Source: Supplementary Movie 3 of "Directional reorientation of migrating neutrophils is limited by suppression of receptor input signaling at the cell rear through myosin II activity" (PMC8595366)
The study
The authors use light to switch on a receptor at one chosen spot on neutrophil-like HL60 cells migrating in straight microfluidic channels (6 µm wide, 3 µm high), and test what is needed to override existing front-rear polarity.

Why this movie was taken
It shows a short, transient stimulation rather than a persistent one. Cells express parapinopsin, a light-activated Gαi-coupled receptor, and a red/far-red FRET sensor for Cdc42, a GTPase associated with the cell front. Four cells from separate recordings are shown side by side, each labelled below with the authors' response class. In each pair, left is the registered sensor fluorescence (grey) and right is computed Cdc42 activity (FRET ratio; blue low, yellow high; colour range set separately for each recording). Cells migrate undisturbed for 60 s, then from time 0 receive 12 pulses of 407 nm light at the rear, one every 3 s; a magenta circle marks the stimulated spot. Frames are 3 s apart; the printed clock runs from -60 to 168 s. Scale bar 25 µm.

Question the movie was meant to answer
How do Cdc42 activity and migration behave in individual cells before, during and after brief receptor activation at the rear?

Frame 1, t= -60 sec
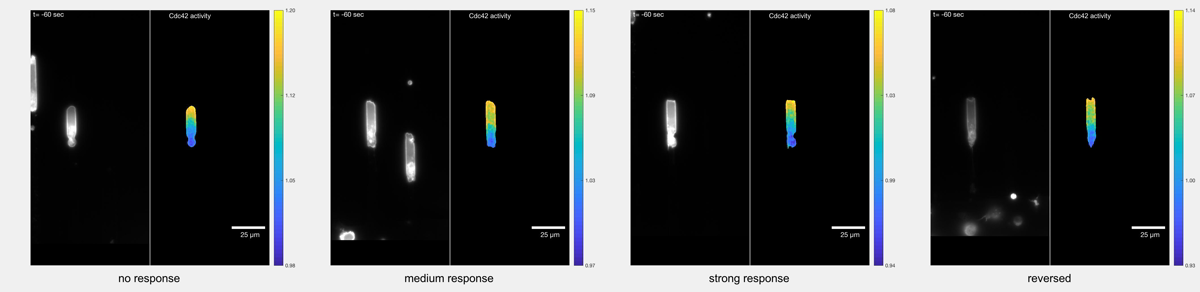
These neutrophil-like HL60 cells are already polarized before any light arrives, each a single front-rear axis laid along its channel. In all four, Cdc42 activity is highest at the blunt leading end and grades down to a minimum at the opposite end, which pinches into a rounded knob in the no-response and strong-response cells and tapers in the reversed cell. That knob is probably a contractile uropod. One frame cannot show movement, so I infer direction from this gradient and shape. The sensor outlines the cell edge, as expected if much of it sits at the membrane, and its own fluorescence is bright toward the rear of the no-response cell where the ratio is low, so the gradient reports activity rather than sensor amount.

In neutrophils generally, Cdc42 and Rac drive actin assembly at the front, while RhoA and myosin II contract the rear, and each module inhibits the other. Chemoattractant receptors feed this circuit through Gαi. Parapinopsin will let light mimic that input at the rear alone, for roughly half a minute, asking whether a brief signal can raise Cdc42 there and overturn the existing front. Ratio scales differ between recordings, so compare patterns, not absolute levels.

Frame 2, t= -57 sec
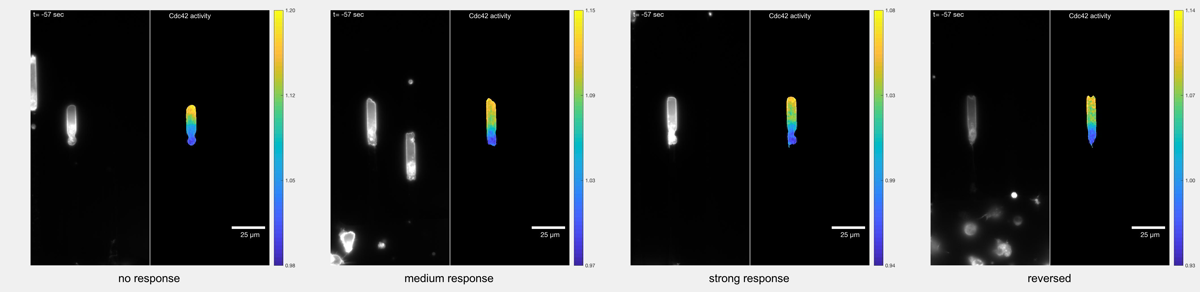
The cells keep their existing polarity, and the tracked cells appear to creep toward their Cdc42-high ends, a first but weak support for the direction I inferred from the gradient. They shift forward by roughly 1-2 µm, yet debris in the same recordings shifts the same way by 0.5-1 µm, so only about 1 µm or less of cell movement is left and speed needs a longer interval. The untracked neighbour in the medium-response recording shifts no more than the debris beside it, so it gives no sign of migrating. Its tip does change from slanted to squarer, probably as the cell edge pushes unevenly across the channel's width.

Cdc42 activity still falls from front to rear in all four cells, and the fine mottling is too variable to interpret. This is the undisturbed state the light must overcome. The bright cells below the medium-response cell were revealed by a change in the imaged area; they did not migrate in.

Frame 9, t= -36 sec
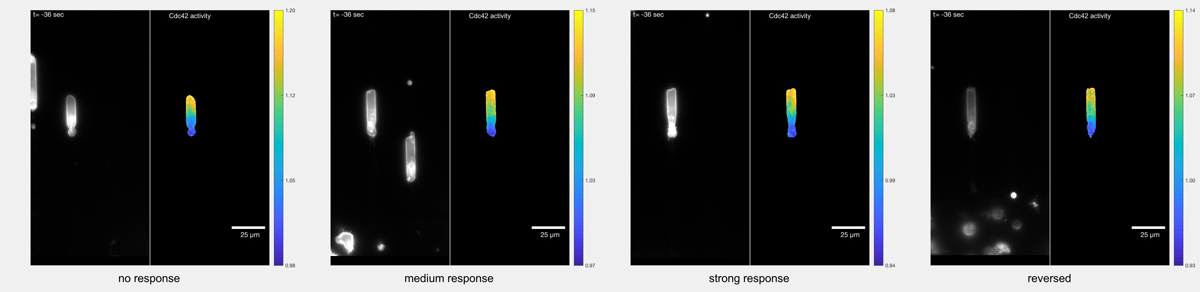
All four tracked cells are now clearly migrating toward their Cdc42-high ends, so the direction I inferred holds. Each cell's front and rear advance together by about 6-7 µm in 21 s, roughly 20 µm/min, with little change in length. Protrusion and rear retraction are therefore closely coupled, probably by front actin assembly matched to myosin-driven contraction of the rear. The tips keep changing shape, from slanted to squared in the medium-response cell, while the Cdc42 gradient moves with the cell. Polarity therefore persists while protrusion fluctuates locally.

The untracked neighbour in the medium-response recording makes no net progress. The shoulder of its upper end draws in around a narrow knob, while its lower end hardly moves. This may be local retraction or a bleb; without a ratio map, its Cdc42 polarity is unknown.

With no light yet, similar baseline movement means speed alone is unlikely to explain the four response classes.

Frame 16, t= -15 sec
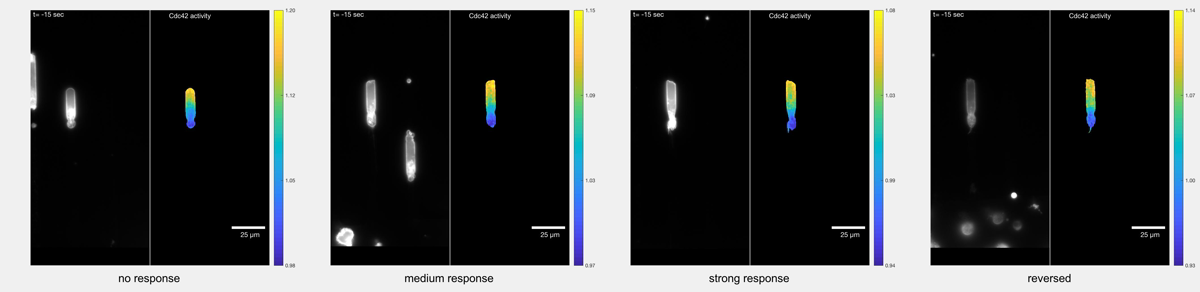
All four tracked cells continue forward at nearly the same pace as before, about 5-8 µm in 21 s, with Cdc42 still highest at the leading end and lowest at the rear. What changes is rear shape. The reversed cell's tapered end becomes a rounded knob behind a constriction about 4.5 µm wide, and the medium-response cell forms a similar, shallower neck. Myosin II contraction probably squeezes these rears. The reversed cell has shed the long thin tail it carried at -60 s and now draws out a fresh one, while the strong-response cell keeps the short tail it has trailed from the start; brief adhesion to the channel wall probably draws membrane into such retraction fibres. The reversed cell thus has an apparently ordinary uropod before stimulation, and nothing here foretells its reversal.

The neighbour in the medium-response recording stays stalled. Rounded bulges appear and change shape at its upper end within single 3 s intervals, and a smaller one emerges below. That favours pressure-driven blebs over simple retraction, my other earlier option, so this cell probably contracts without organizing a productive front.

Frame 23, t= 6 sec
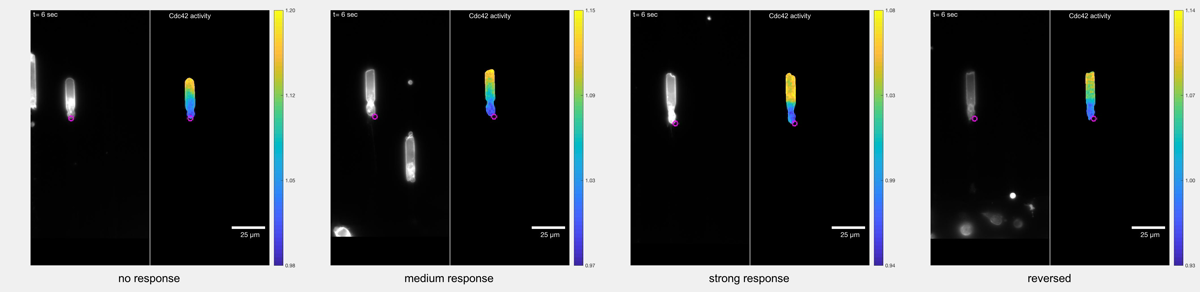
The light has now begun to activate parapinopsin at each cell's rear, but after only about two or three of the 12 pulses the existing polarity still holds. All four tracked cells keep advancing, by about 5-8 µm in 21 s, and Cdc42 remains highest in front and lowest at the rear. The strong-response cell alone shows a first hint of a response: its rear ratio has crept just above its steady baseline, by a small fraction of the front-rear difference. The other cells show no rise that can be trusted yet. Receptor activation must pass through Gαi-coupled signalling to reach Cdc42; when a related neutrophil line was lit globally, that took less than 20 s to peak (PMC8595684), so a lag of seconds is expected. Rear contractility may also be resisting the input, but this frame cannot separate the two.

High Cdc42 activity extends farther back from the strong-response cell's front than at -15 s. That expansion is already present at time 0, so it is probably a spontaneous fluctuation. The reversed cell's trailing tail likewise shortens before stimulation, presumably as adhesion releases.

The unstimulated neighbour keeps blebbing at both ends without net travel, consistent with contraction lacking a stable front.

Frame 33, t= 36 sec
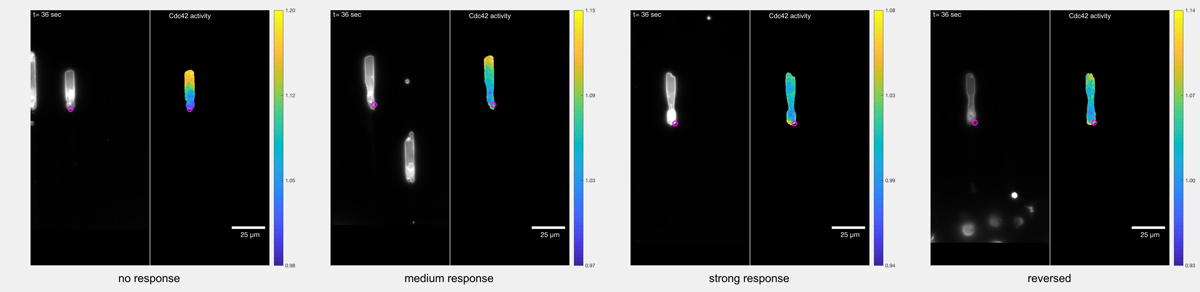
Receptor signalling now reaches Cdc42, and the four cells diverge. The no-response cell keeps its axis but is not untouched: its front slows from about 20 to 6 µm/min after 18 s, and its rear knob is smoothed out. In the medium-response cell Cdc42 rises gradually at the lit rear, most visibly at the tip from about 27 s, yet the front stays highest. Its rear stops by about 24-27 s and then begins to push slightly backward, while the front keeps near its baseline pace until about 33 s, so the cell starts to stretch. Probably the new input has relaxed rear contraction without displacing the old front.

The strong-response and reversed cells go further, in a clear order. Their rears halt and Cdc42 begins to rise there from about 9 s, their fronts stall by about 15 s, and only from about 24 s does Cdc42 fall at the distant front. By then the rears are filling out and extending backward, leaving dumbbell shapes. The front thus stops before its Cdc42 visibly drops. The later remote loss suggests that the ends compete, perhaps for shared front components or through membrane tension; the movie cannot say which. At 36 s, as the pulses end, these two share a shape, but the strong-response cell has lost more of its frontal Cdc42. Reversal is not yet decided visibly.

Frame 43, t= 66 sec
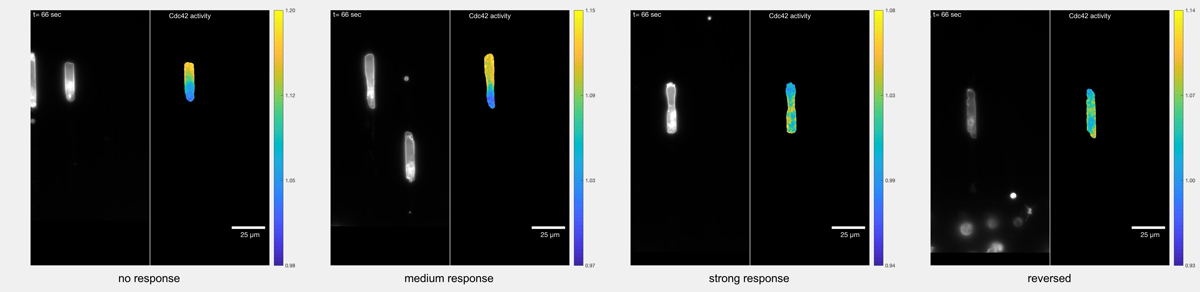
The pulses have stopped, yet the fates keep separating. In a related neutrophil line with the same kind of receptor and sensor, long-wavelength imaging light shut the receptor off and Cdc42 fell immediately (PMC8595684), so what persists here is probably each cell's own polarity circuit. The reversed cell has now turned around: its former rear advances about 9 µm while its old front withdraws slightly farther, near its original speed. Cdc42 is low at the old front, which rounds up and then grows small lateral bulges, probably from myosin-driven contraction. Cdc42 stays high at the new tip, which pushes obliquely along one side of the channel. A brief input probably seeded a front that now sustains itself through positive feedback.

The strong-response cell also backs up, by about 6-8 µm, and keeps its waist. It too carried a compact Cdc42 cap across its lit rear, sharpest near 48 s, but the cap breaks up at about 60-66 s and activity spreads in patches through the waist and rear half. The old front is now its lowest region, so the original axis is lost while the new front is already dispersing.

The medium-response cell's rear pushes back a further 1-2 µm until about 50 s, stretching the cell to roughly 42 µm, then gives way and retracts as Cdc42 there falls and high activity spreads back from the original front. The no-response cell continues forward at about 12 µm/min; its rear is still knobless, with Cdc42 slightly above baseline.

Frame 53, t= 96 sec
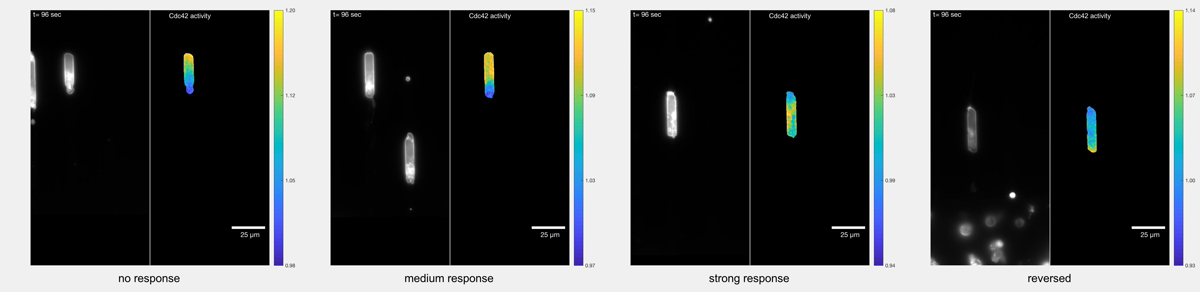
The polarity circuits now settle more clearly, a minute after the light stopped. The reversed cell migrates fully in its new direction: its new front advances about 11 µm in 30 s, near its pre-stimulation speed, and its old front follows slightly faster. Cdc42 stays in a narrow cap at the new tip, which broadens from an oblique lobe across the channel, and falls elsewhere, while the old front becomes lowest and narrows to a tip rich in sensor. That end has probably become a contractile uropod.

The strong-response cell gains only 2-3 µm at its former rear, all before about 75 s, while its old front withdraws about 7 µm, so it shortens and loses its waist. Cdc42 is lowest at the withdrawing old front and spread in patches along the rest of the cell, with no cap at either end. Retraction has therefore outlasted the front that the light induced.

The medium-response cell recovers its original axis from behind: its low-Cdc42 rear retracts about 8 µm while its front scarcely advances, probably through restored rear contraction. High Cdc42 now fills most of the cell ahead of that rear, much farther back than before stimulation, so the direction of the gradient has recovered but not its graded shape. The no-response cell moves about 7 µm forward and regains a rear knob, as Cdc42 there returns close to baseline.

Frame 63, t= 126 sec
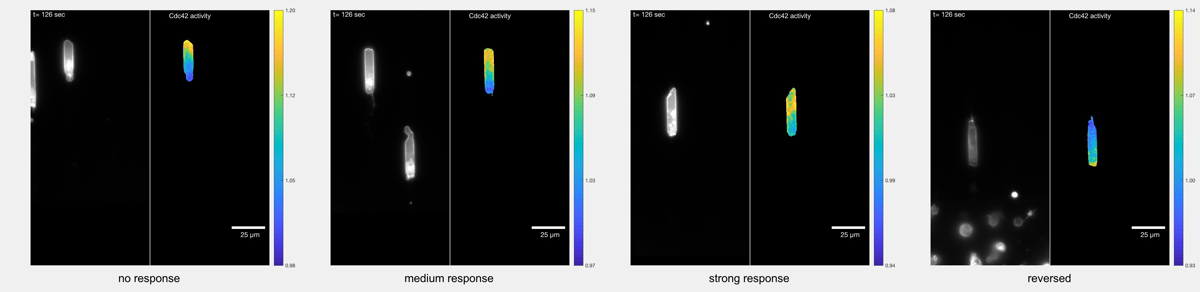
The polarity circuits now settle in opposite directions, and the strong-response cell's competition tips back to its original front. Its patchy Cdc42 resolves by about 117 s into high activity at that end and low activity toward the formerly lit rear. The old front then becomes a slanted tip and advances roughly 2-3 µm, mostly late in the interval, while the rear hardly moves. Cdc42 thus repolarizes before sustained migration. A residual bias, such as front components or rear contractility that survived the pulse, probably favoured the old axis; backing up therefore did not commit the cell to turning.

The reversed cell keeps its Cdc42 cap and advances about 10 µm in its new direction. Its old front, now lowest in Cdc42, trails a thin beaded tail, supporting its conversion into a working rear.

The no-response cell regains its baseline speed, about 20 µm/min. The medium-response cell moves only 2-3 µm forward although Cdc42 is again high in front and low behind. Its high zone still reaches unusually far toward the rear for most of the interval, narrowing only near the end, so the correct direction of polarity is not enough for full speed; a focused front, or another component, is probably still missing.

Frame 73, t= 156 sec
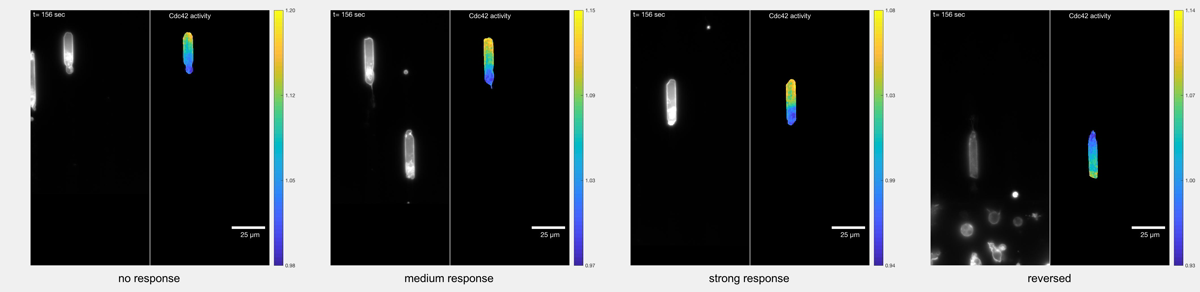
The strong-response cell now completes its return: with Cdc42 already restored at the original front, sustained migration follows. For the first 9 s both ends move only about 1-2 µm; then the front accelerates to roughly 16 µm/min and the rear slightly faster, shortening the cell a little. Its slanted, notched tip fills out by about 150 s into a dome spanning the channel, while Cdc42 falls further in the formerly lit rear, sharpening the gradient. Probably a broad actin-driven front and rear contraction have recoupled, with the pulse leaving no lasting second front.

The medium-response cell recovers too, advancing about 8 µm in front and 6-8 µm behind and trailing a thin tail. As it speeds up, from about 129-135 s, its overextended high-Cdc42 zone shrinks back to a gradient like that before the light. The direction of polarity thus returned up to a minute before full motility, but its graded shape returned together with it. The no-response cell continues forward, somewhat slower at about 13 µm/min, within the fluctuation seen earlier.

The reversed cell keeps moving about 10 µm in its new direction, Cdc42 highest at its new front and its tail shortening. Two minutes after the light ended, one class alone retains the new axis, consistent with bistable polarity.

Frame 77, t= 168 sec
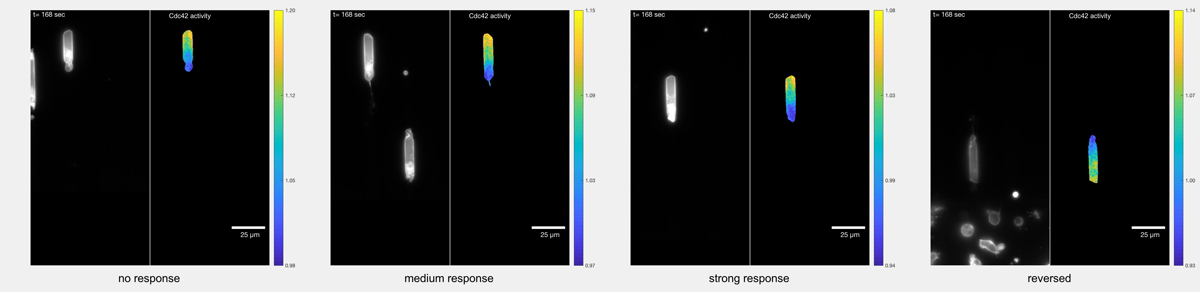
The polarity circuits hold the outcomes already reached: three cells keep their original axis and the reversed cell keeps its new one. The no-response cell slows further, moving forward only 1-2 µm in 12 s with its gradient intact. The medium- and strong-response cells each gain about 2-3 µm, front and rear together, so their recovered axes still drive movement.

The reversed cell advances about 3-4 µm at both ends, close to its pre-stimulation speed. Its new tip stays slanted, leading along one side of the channel, and its low-Cdc42 rear keeps a narrowed knob and thin tail. Patchy high Cdc42 now reaches back from the tip toward mid-cell; this may be ordinary front fluctuation, since migration does not change.

Over two minutes after the pulses, the reversal therefore outlasts its trigger, probably through positive feedback at the new front and contraction at the new rear. With one cell per class, the movie cannot show why only this cell crossed the threshold.

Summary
These neutrophil-like cells keep a single Cdc42-rich front and a low-Cdc42, probably contractile rear, which in other work inhibit each other (PMC10150694). From -60 to 0 s all four migrate toward the Cdc42-high end at roughly 20 µm/min. Parapinopsin activation at the rear (spot shown from 3 to 36 s) acts in steps. In the strong-response and reversed cells the rears halt and gain Cdc42 from about 9 s, the fronts stall by about 15 s, and from about 24 s Cdc42 falls in front while the rears extend backward. The medium-response rear gains some Cdc42, stops by about 24-27 s, then pushes back until about 50 s; its front halts at about 40 s. The no-response cell keeps its axis and advances throughout, but it slows during the pulses, loses its rear knob and shows a slight Cdc42 rise there until about 75 s.

After the light, the reversed cell turns by 66 s, keeps a Cdc42 cap at its new front and holds that direction to 168 s. The strong-response cell backs up with a similar cap, loses it at about 60-66 s, restores Cdc42 at its original front by about 117 s and resumes migration after about 135 s. The medium-response cell regains the direction of its gradient from about 66 s, but its graded shape and full motility only from about 130 s.

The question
The movie answers this clearly for these four cells. Before stimulation (-60 and -15 s) all share the same polarity and similar motion. During it (36 s) responses range from slowing with the axis kept, through a stalled rear with modest local Cdc42, to a stalled front with Cdc42 raised at the rear and lost in front. Afterwards (66-168 s) three cells keep or recover their original axis, and one stays reversed for more than two minutes. A brief input can therefore be resisted, be undone after transient backing, or outlast its trigger. It answers only partly at the population level: with one chosen cell per class, it gives neither frequencies nor causes, and it shows no light-only control, so small ratio changes at the lit spot could include sensor bleaching.

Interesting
First, motion and Cdc42 do not switch together. As the strong-response and reversed cells turn, they start backing up at about 24-30 s, before Cdc42 at the rear exceeds that at the front, at about 33 and 40 s. Other work on these cells likewise finds that direction reverses before the two ends reach equal Cdc42 (PMC10150694). On recovery the order flips: in the strong-response cell Cdc42 returns to the old front before migration resumes. I am fairly confident of the order, not the cause. Restored contractility or adhesion may be limiting. ROCK inhibition is reported to raise the fraction of reversing cells (PMC10150694); image Cdc42 with myosin II under mild inhibition and time both switches.

Second, the distant fronts stall about 10 s before their Cdc42 visibly falls. The ends may communicate mechanically first, for instance through membrane tension, or by a signal this sensor does not report; competition for shared components could follow. The order looks real, but the mechanism is a guess. Measure tension, or stimulate while blocking actin assembly, and time the front's decline.

Third, the strong-response and reversed cells both form a Cdc42 cap at the lit end; only the reversed cell keeps it. Maintaining the cap, rather than forming it or backing up, may mark commitment. With one cell each, confidence is low. Quantify cap lifetime against outcome in many cells, and re-stimulate strong responders as the cap breaks up, around 60-66 s.

